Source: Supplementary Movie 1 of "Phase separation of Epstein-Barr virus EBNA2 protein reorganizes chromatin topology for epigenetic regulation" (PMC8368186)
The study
The authors express the Epstein-Barr virus nuclear protein EBNA2, a transactivator of viral and host genes, in cultured human cells. They ask how it is organised in living cells, whether it has liquid-like properties, and how this relates to host chromatin.

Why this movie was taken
It belongs to a series testing 2, 5 and 10% 1,6-hexanediol, a compound widely used to probe liquid-liquid phase separation in cells; this one is the 2% condition. HEK 293T cells were transiently transfected with scFv-mNeonGreen-EBNA2, so green reports the tagged EBNA2. There is no DNA or membrane marker. Single panel, live confocal imaging 24-48 h after transfection, with the compound added during imaging. The file has 30 frames; the frame interval and the exact frame of addition are not given, and no clock is printed. Scale bar 5 µm.

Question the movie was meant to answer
Does the distribution of EBNA2 in living cells change during exposure to 2% 1,6-hexanediol, and if so, how and when?

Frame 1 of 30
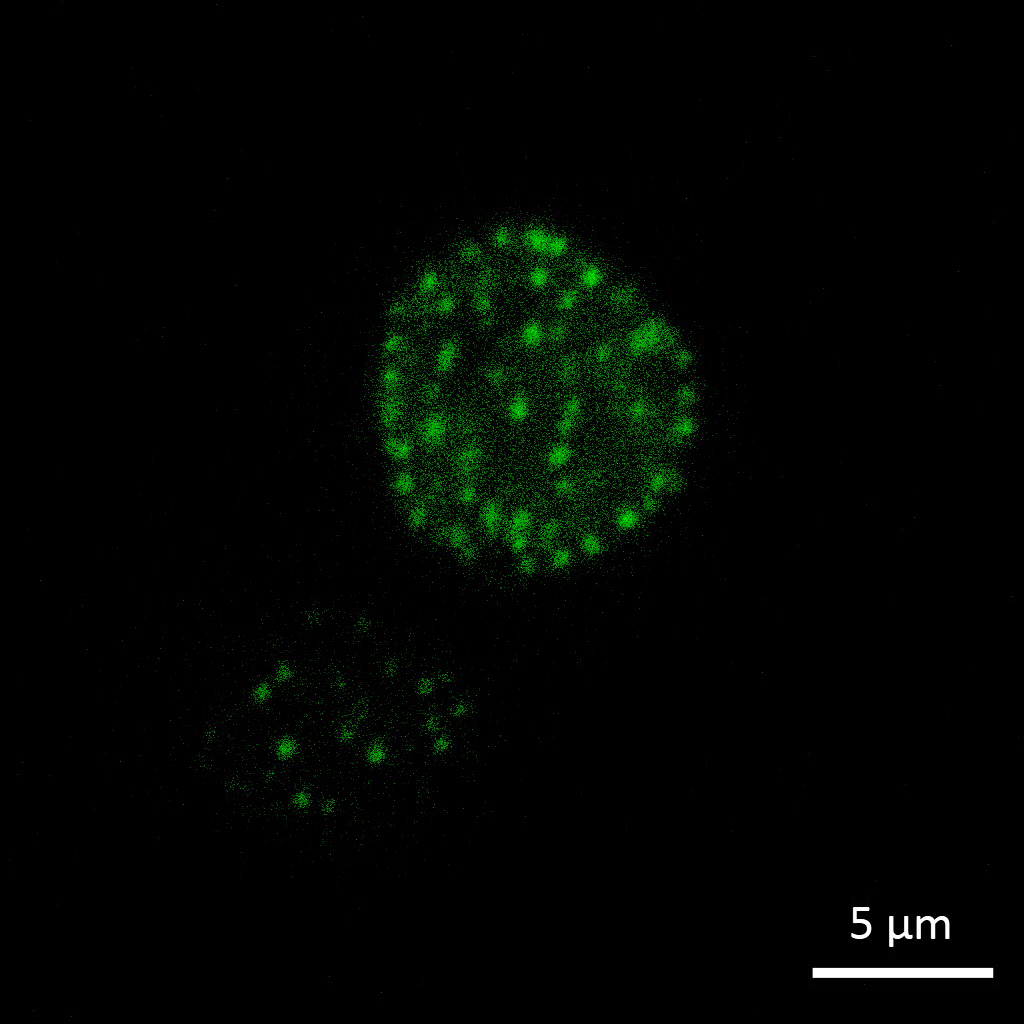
EBNA2 is a viral transactivator that does not bind DNA on its own: from other work, it reaches enhancers and promoters through host factors such as RBPJ and EBF1, and its acidic activation domain recruits coactivators including p300/CBP. Long, proline-rich disordered stretches could support weak, multivalent contacts that concentrate it into condensates. 1,6-hexanediol weakens hydrophobic contacts, so foci held together mainly by these should release EBNA2 into the nucleoplasm, while foci anchored more firmly, for instance to chromatin, should persist. The compound can also alter chromatin and membranes, so dissolution alone would not prove liquid behaviour.

At the start, EBNA2 is split between two pools in the brighter cell. Dozens of foci, roughly half a micrometre across, stand out from a weaker diffuse pool filling a rounded region about 9 µm wide, which is presumably the nucleus. Many foci line its edge, perhaps held near peripheral chromatin or the envelope, and some adjoin one another, either clustered or unresolved. The neighbouring cell holds fewer, dimmer foci over little diffuse signal, probably because it expresses less EBNA2 or lies partly out of the focal plane. Both cells appear to be in the condensed, punctate state, which serves as the reference, although whether hexanediol is already present is unknown.

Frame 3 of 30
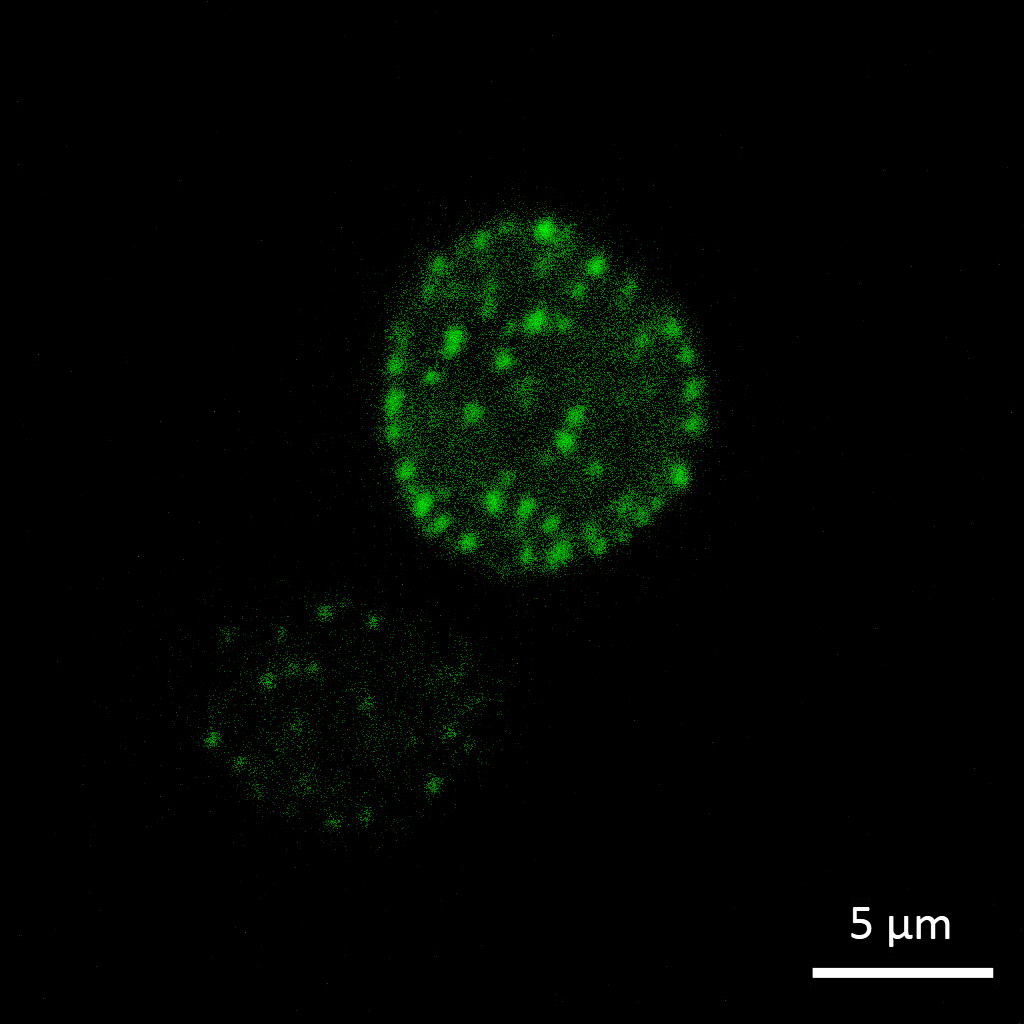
EBNA2 remains condensed over this interval, with no net release into the nucleoplasm. In the brighter nucleus dozens of foci persist and the diffuse pool between them stays similar. Several can be followed, such as the pair near the centre and the elongated focus to its upper left, and they roughly keep their relative positions, as expected if surrounding chromatin or crowding restrains them.

Other foci change: a bright central one fades to a smear, new ones sharpen, and the cluster at the upper right edge gives way to separate spots. The neighbouring cell also loses two bright interior foci while others appear toward its rim. Gains alongside losses in both cells argue against dissolution. More likely the optical section has shifted, probably toward the nuclear middle, since rim foci sharpen and the interior empties; liquid added to the dish could do this, but so could drift. Some real focus movement or exchange cannot be excluded in a single plane.

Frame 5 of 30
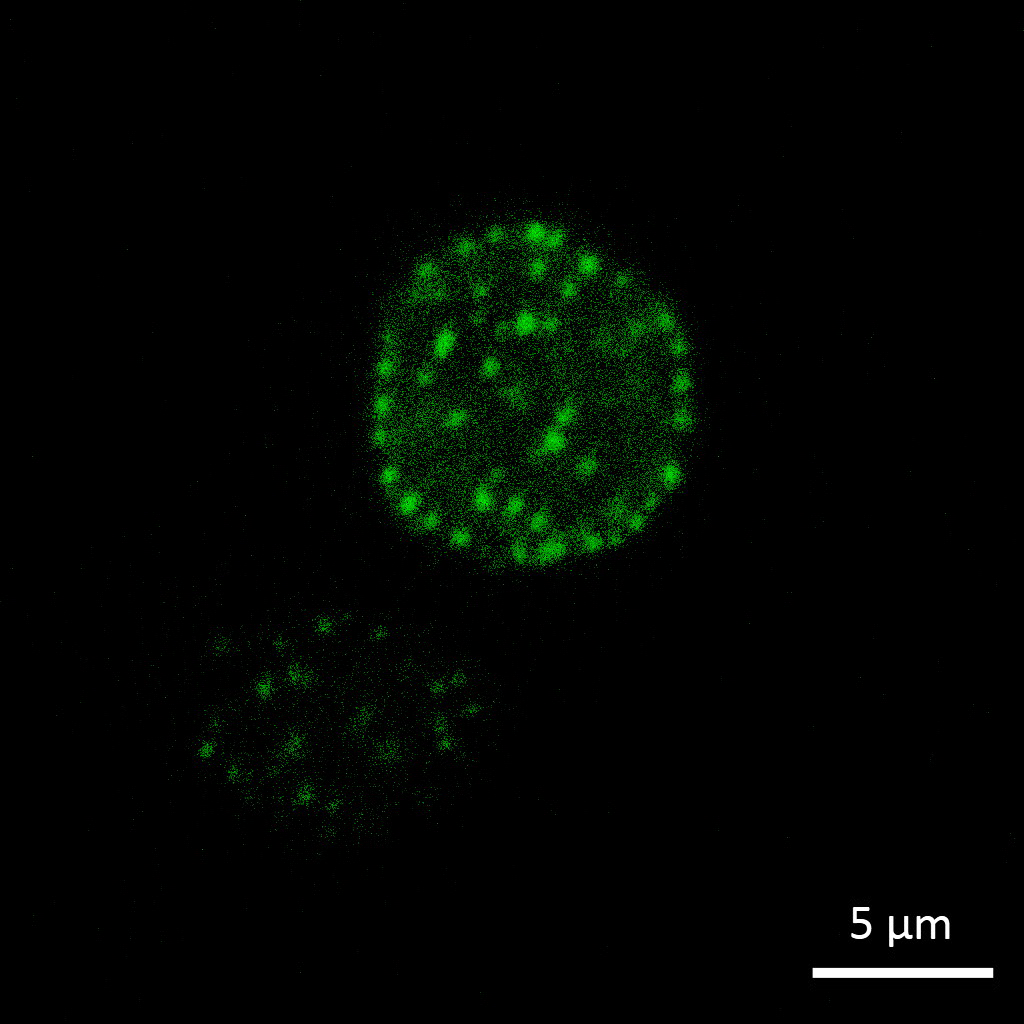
EBNA2 stays condensed, and foci that had slipped out of view start to return to their old places. The optical section seems to turn back between frames 4 and 5: in the dim neighbour, interior foci lost since frame 1 reappear as blurs and the pattern again resembles frame 2 while rim foci gained meanwhile weaken, and the bright nucleus also moves back toward its frame 2 arrangement. Foci that come back in the same positions are lasting structures, so most of the earlier gains and losses were sectioning, not dissolution and reassembly.

The brighter nucleus also shifts sideways, by about 0.3-0.4 µm in its upper part and only about 0.1 µm along its lower rim, so it turns or deforms slightly. Rim and interior foci go with it and most keep their neighbours, which strengthens the idea that chromatin or another nuclear scaffold restrains them, though a crowded nucleoplasm could do the same. The diffuse pool does not rise, as release from foci would require.

The central pair remains two joined foci: a third lobe shows beside it in frame 4, then is barely distinguishable as the lower focus brightens. That could be a small focus merging, or one passing through the optical plane, but the pair itself does not fuse or round up. Any hexanediol present has not visibly dissolved EBNA2.

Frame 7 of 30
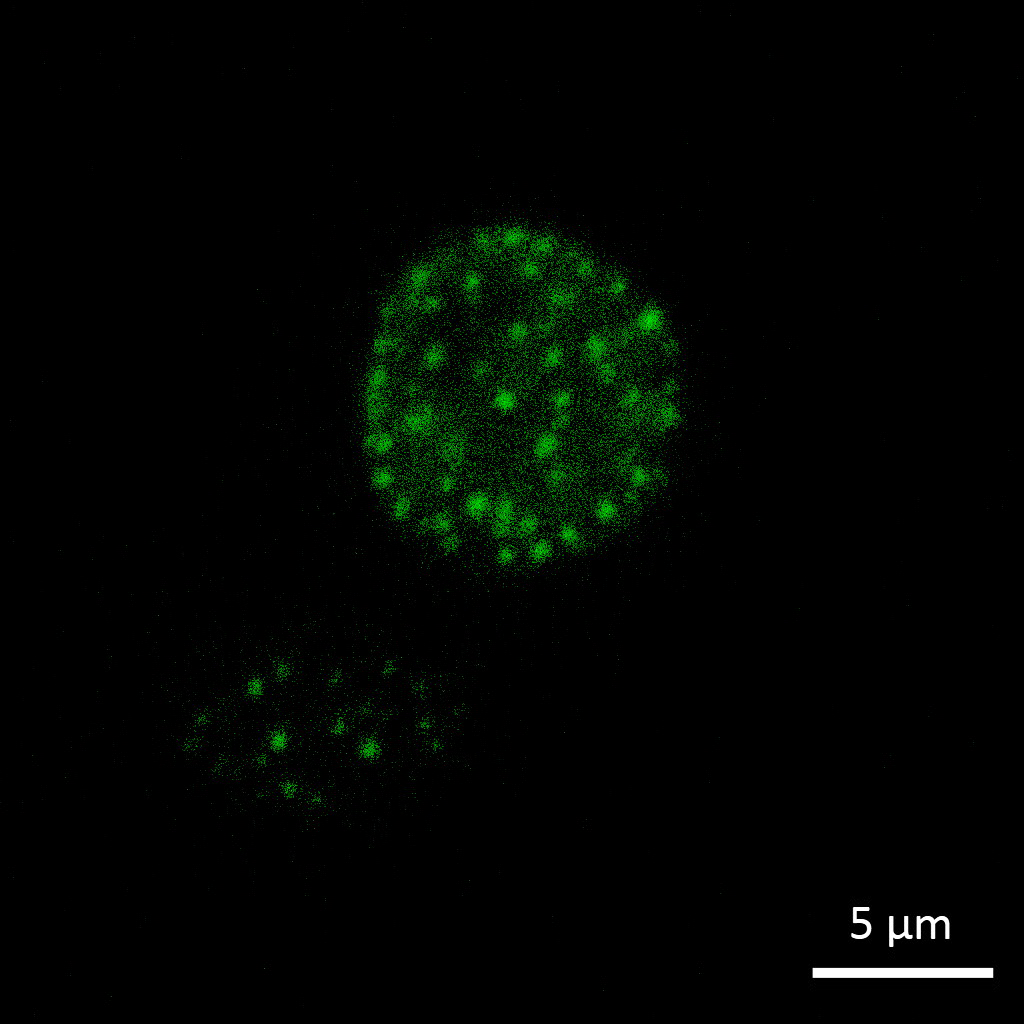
EBNA2 remains in foci, and both cells now show nearly the same foci as at the start. The section keeps moving in the direction it took after frame 4: by frame 6 the bright nucleus closely resembles frames 1 and 2, and by frame 7 the dim neighbour again shows the same bright interior foci as in frame 1, while its uppermost rim foci fade. The compact central focus that sharpens in the bright nucleus is likewise in the place of the central focus seen at frame 1. EBNA2 assemblies therefore keep their identity and spacing over at least seven frames, and the apparent turnover is foci crossing the optical plane.

The central pair has not simply pulled apart: its upper member dims while a fainter focus beyond it brightens, making the pair look more widely spaced. This favours the plane-crossing explanation for the earlier third lobe.

The rim foci are less crisp as the bright nucleus's section narrows slightly, but the diffuse pool shows no clear matching rise and is close to its level at the start. A small loss of EBNA2 from individual foci could hide in this shift; wholesale release to hexanediol is not visible.

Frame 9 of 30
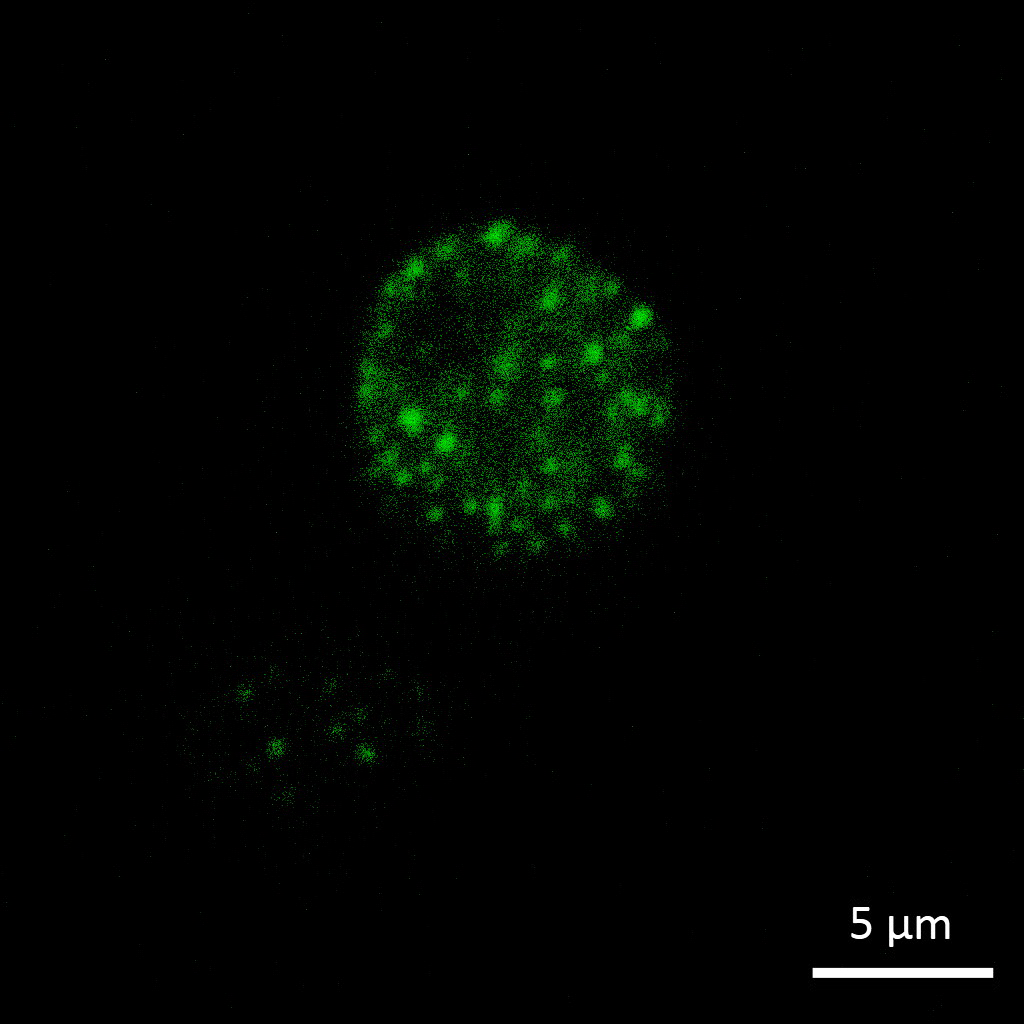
EBNA2 remains condensed in the bright nucleus, where foci again exchange places in the plane. Two blurred foci in the left interior sharpen in sequence, one by frame 8 and the other by frame 9, into some of its brightest, while the compact central focus and the lower member of the central pair fade. Foci strengthen along the top rim and weaken along the bottom, so the nucleus is probably tilting as well as shifting axially.

A zone about 2 µm wide in the upper left interior loses its foci and much of its diffuse EBNA2. Dissolution should brighten the surrounding nucleoplasm, so this is more likely a compartment that excludes EBNA2, perhaps a nucleolus, entering the section.

The dim neighbour now mostly loses foci, unlike its earlier balanced turnover, and edges slightly farther from the bright cell. Leaving focus is the simplest explanation, since its diffuse signal does not rise. Its lower EBNA2 level could make its foci more hexanediol-sensitive, but the EBNA2 released might be too faint to detect.

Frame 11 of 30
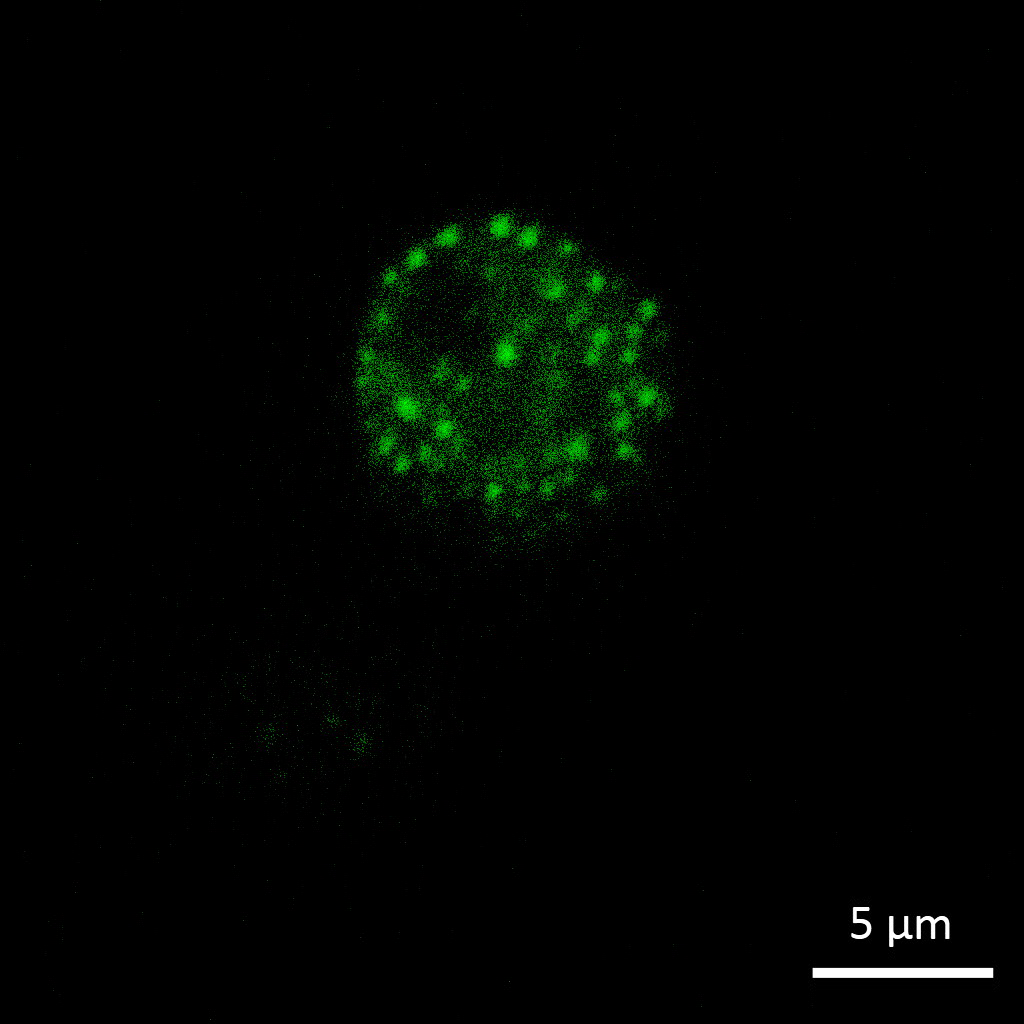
EBNA2 in the bright nucleus is still concentrated in foci, with no sign of hexanediol releasing it. A broad central smear contracts in place into one of the most compact, brightest foci, and a fainter one in the lower right interior brightens. Top rim foci sharpen into a beaded row, while the bottom rim and small central foci fade. One bright focus on the right becomes an adjoining pair, through either separation or a second focus entering the plane.

The EBNA2-poor upper left zone is now better outlined and keeps its place beside the rim, which supports a fixed compartment such as a nucleolus over local dissolution.

Lower foci move up by 0.3-0.5 µm, top ones by only about 0.2 µm, so the nucleus is probably tilting or deforming slightly, not just drifting.

The dim neighbour falls to a few faint foci, without a diffuse rise. Leaving the plane remains likeliest, since the bright nucleus also fades on the side facing it, but selective dissolution there cannot be excluded.

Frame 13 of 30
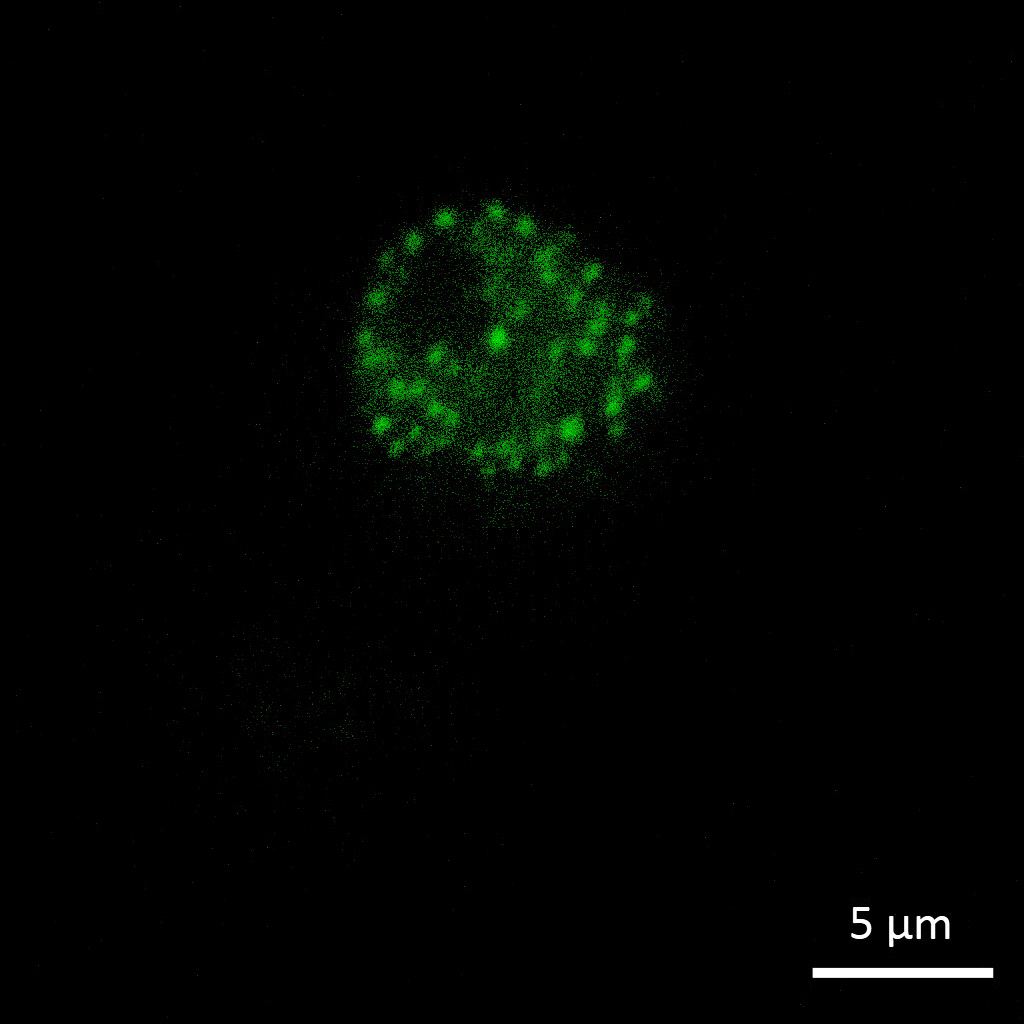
EBNA2 still holds most of its foci in the bright nucleus, although their contrast is lower. The central focus and the large lower right focus stay compact and bright, while the brightest left interior focus fades stepwise and ends beside a similar, weaker neighbour. Top rim foci dim too, and some right-hand foci now look joined. The nucleoplasm between foci is about a tenth brighter than at frame 11. Some early EBNA2 release could produce that, but the nuclear section is narrowing at the same time, so the plane is probably nearing a cap of the nucleus, where out-of-focus foci add to the signal between the sharp ones. The uneven fading fits such a focal change at least as well as dissolution.

Most foci travel together by about 0.4-0.6 µm away from the neighbour, now including the top rim, so whole-nucleus movement dominates, with slight tilt or deformation. The EBNA2-poor compartment moves with them, again fitting a nucleolus.

The dim neighbour keeps one faint focus at frame 12, then only haze. Its gradual loss without a diffuse gain still favours leaving focus, so it cannot serve as evidence of dissolution.

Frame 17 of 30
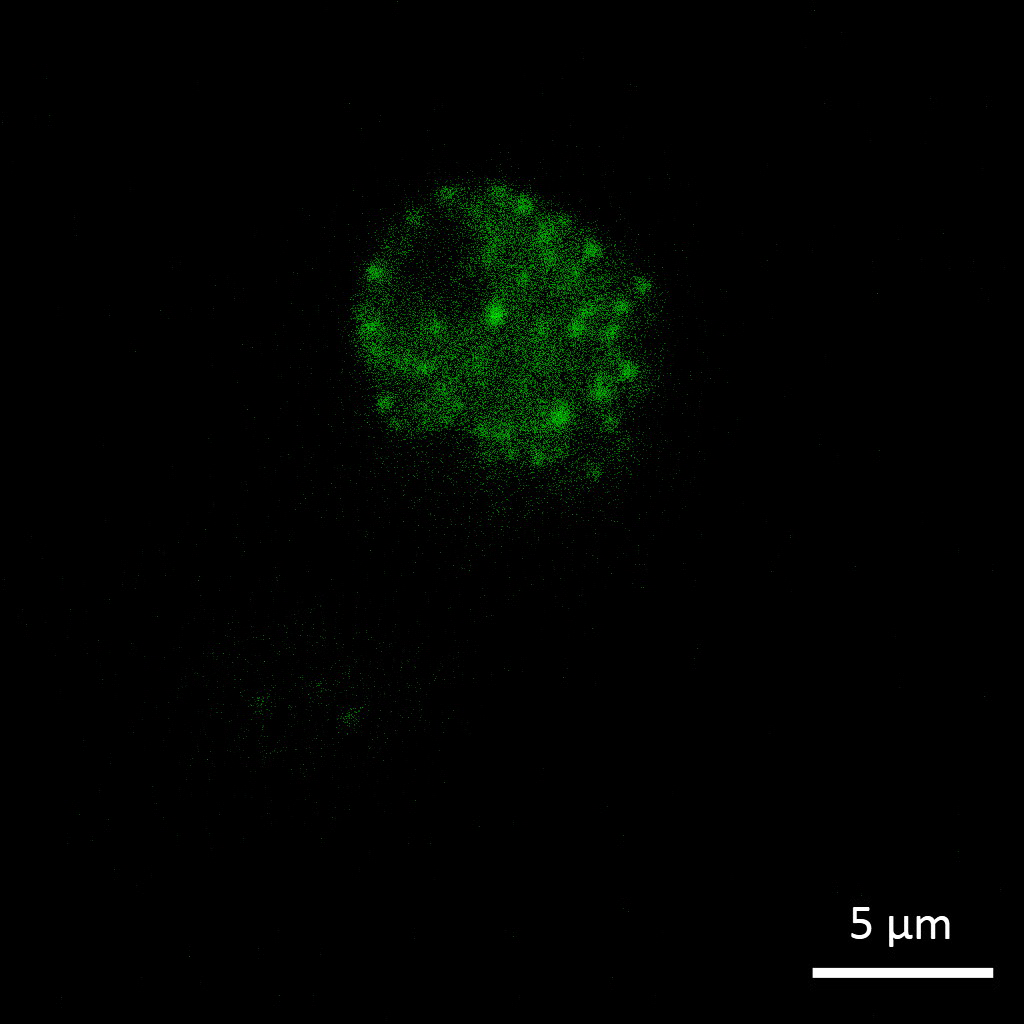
EBNA2 in the bright nucleus now shifts from foci toward the diffuse nucleoplasmic pool, the first change in this movie that is hard to explain by focus alone. Frame 14 is still punctate, but from frame 15, and most clearly by frame 17, many left, lower and top rim foci weaken while the signal between foci becomes fuller. The nuclear section is smallest at frames 15-16 and then widens, so the plane has turned back, and frame 17 cuts the nucleus at a level similar to frame 14. At that similar level the nucleoplasm between foci is about a fifth brighter and roughly a third of the bright foci are missing. Such paired loss and gain is expected if hexanediol loosens weak hydrophobic contacts among EBNA2 molecules or with partners.

The response is uneven: the central and large lower right foci remain compact, perhaps because they hold more EBNA2 or are more firmly anchored. The EBNA2-poor compartment stays dark as its surroundings fill, supporting a nucleolus that excludes even mobile EBNA2.

Most of the nucleus moves another 0.4-0.7 µm, taking its remaining foci with it. The dim neighbour regains two or three faint foci in their earlier arrangement, as expected from the same focal return, which weakens selective dissolution as the reason for their earlier loss.

